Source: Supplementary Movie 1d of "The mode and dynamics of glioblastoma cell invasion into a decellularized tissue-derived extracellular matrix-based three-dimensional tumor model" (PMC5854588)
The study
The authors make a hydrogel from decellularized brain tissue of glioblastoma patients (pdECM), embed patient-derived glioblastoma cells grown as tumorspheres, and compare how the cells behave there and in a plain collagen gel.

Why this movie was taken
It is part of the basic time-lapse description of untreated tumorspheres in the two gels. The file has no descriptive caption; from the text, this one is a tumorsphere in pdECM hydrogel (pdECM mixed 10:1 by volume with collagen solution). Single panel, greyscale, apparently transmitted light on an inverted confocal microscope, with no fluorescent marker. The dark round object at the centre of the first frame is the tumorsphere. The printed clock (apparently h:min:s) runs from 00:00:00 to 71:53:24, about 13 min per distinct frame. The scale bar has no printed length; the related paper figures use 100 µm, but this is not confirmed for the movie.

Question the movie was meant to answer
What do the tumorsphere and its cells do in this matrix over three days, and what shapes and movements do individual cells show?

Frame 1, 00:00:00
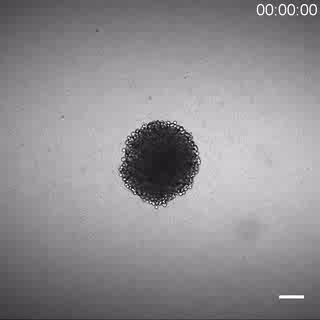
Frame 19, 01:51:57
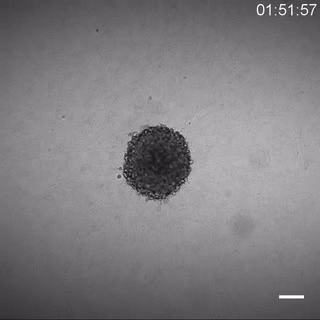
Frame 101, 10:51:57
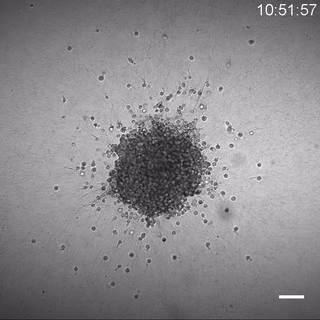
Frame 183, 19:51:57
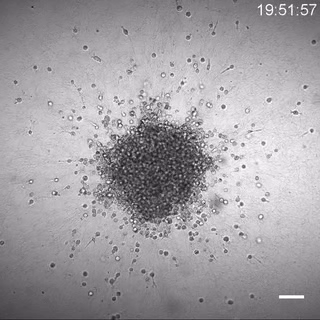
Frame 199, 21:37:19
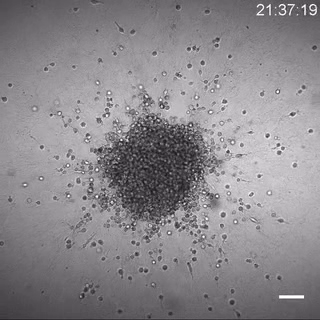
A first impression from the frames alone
The tumorsphere narrows and pulls gel inward, then re-widens as cells start to exit. Seen: the sphere narrows by about 14% by roughly 01:12. Gel texture moves inward on all sides, and the notes record that it keeps moving after the sphere stops shrinking. The first cells are clear of the rim by 02:18, and the starting width returns by about 03:50. The order suggests an active load-then-release sequence: rim cells grip and tension the matrix, and the taut matrix then helps pull the rim apart and guide exit. Spheroid-driven gel contraction is known. The tight timing between re-expansion and a nearly all-round onset of escape is the part worth quantifying. The link between them is inference; gel settling, fluid flow or warming after casting could also move the gel.

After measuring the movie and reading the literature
Tumour ball squeezes, hauls gel in, then disperses
In one movie, a glioblastoma cell ball in brain-matrix gel narrows by about 14% in its first 70 minutes while gel on all sides slides towards it; it then widens and sheds cells while the gel still slides inward, so no spring-back of the gel is seen.

What cannot be settled comes first. Whether cells cause the gel motion needs an empty gel, fixed spheres or myosin block, and whether tension guides escape needs gel cutting. None exists in these files, and only one sphere in brain-derived gel could be measured.

That sphere tightens before it lets cells go. Its diameter falls to 0.86 of the start at about 72 min (0.866 by another method). The edge turns outward at 86-99 min and regains its starting position between 3.2 and 4.5 h, depending on whether cells touching the rim are counted. A few cells are free by 99-125 min; escape becomes general at about 140-180 min and covers 9 of 12 sectors by 4 h.

The gel moves too. Tracking recovered imposed motions of 0 and 1 pixel. Inward motion first appears beside the sphere, then through the field at about 1-2 pixels per 13 min, fading over 5-11 h. Net motion was inward in 20 of 20 intervals from 20 to 283 min, though three had few usable patches and the one at 138-151 min was weak. An unfocused object moved in by 17.7 pixels, matching the texture, while four specks stayed put.

So the observation stands. The 'load' half of the interpretation is plausible; spheroids elsewhere contract matrix this early. The 'release' half is not supported: stored tension letting go should send gel outward, yet it moved inward in 15 of 15 intervals after the edge turned. Cells more likely haul gel in as they climb out, but that is inference.

Gel settling is the main rival. Uniform shrinkage about the sphere is disfavoured in 18 of 20 intervals by the far-to-near ratio, but two intervals allow it. The profile is also flatter than a linear elastic pull, and fitted centres wander. Edge-anchored shrinkage is not excluded. The collagen sphere shows a 3.7% dip near 1 h, so some narrowing may be a generic embedding response; its gel motion was unmeasurable.

The source paper does not report this; Fig 3A jumps from 0 to 24 h, and Figs 1, 4, 5, 7 and Supplementary Fig 2 do not show it. The nearest paper, PMC11069407, saw inward gel around contracting untreated and expanding drug-treated glioblastoma spheres. What remains is the two states in sequence in one untreated sphere in brain matrix: a modest new case.

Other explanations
1. Gel settling, warming or continued setting after casting. Probability 0.15. For: just after gelation at 37 C, brightness drift, flat distance profile, blob sigma 11 to 5.4 px, 2 of 20 intervals compatible with uniform shrinkage. Against: starts next to the sphere; uniform shrinkage disfavoured in 18 of 20 intervals. A gel anchored at its edges could shrink non-uniformly, and the sphere lies at the image centre, so this is not excluded.

2. Osmotic, pH or temperature shrinkage of the sphere with gel stuck to it. Probability 0.08 as main cause; it may contribute to the first hour. For: a dip at about 1 h also in collagen. Against: gel keeps moving in after the rim turns, 15 of 15 intervals.

3. Focus drift altering outline and fibre positions. Probability 0.05. For: halo and core brightness change in the first hour. Against: about 18 px sustained motion in texture and in an object at another depth.

4. Elastic recoil of taut gel pulling the rim apart. Probability 0.02. Against: 0 of 15 re-widening intervals show net outward gel motion.

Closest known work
PMC11069407 (opened), nearest: glioblastoma spheroids in 1 mg/ml collagen. Far-field gel moves inward before migration; untreated spheroids contract, YU252-treated ones expand while gel still moves inward; modelled by surface tension, cell-matrix interaction and poroelasticity. Same: both combinations of sphere and gel motion. Left as new: both in sequence in one untreated patient-derived sphere, in brain-derived matrix.

PMC4896628 (opened): CT26 spheroids contract collagen immediately after seeding, first exit about 9 h; cutting the collagen reduces invasion. Same: contraction before exit and the tension-exit idea. Differs: spheroid size increases over time; exit far later.

PMC7192581 (opened): A172, U87 and breast spheroids pull collagen early; slow spatial decay at high force; A172 rests 2 h after a fast start. Differs: passages read do not describe re-widening tied to exit.

PMC13768457 (opened): local rim compaction before protrusions and long-range inward matrix motion, mean 2.9 um/h, in MDA-MB-231. Differs: partial compaction, slower, another tumour.

PMC11078555 (abstract only): contractility modes and escape in breast and cervical tumour.

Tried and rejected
Gel motion in collagen Movie 1a: readings alternated between about 0 and about 4 px, once outward; in frames reading near zero 61-71% of gel pixels were identical to the next frame in three intervals, a sign of copied blocks, so zero there is not a true negative. The main movie had 6-26% identical pixels in the four intervals checked, which could bias motion towards zero, not create inward motion. A two-frame-spacing matcher lost most patches at 46-86 min. Sink centre and decay exponent fits were unstable. Frames 3-5 discarded as mixed.

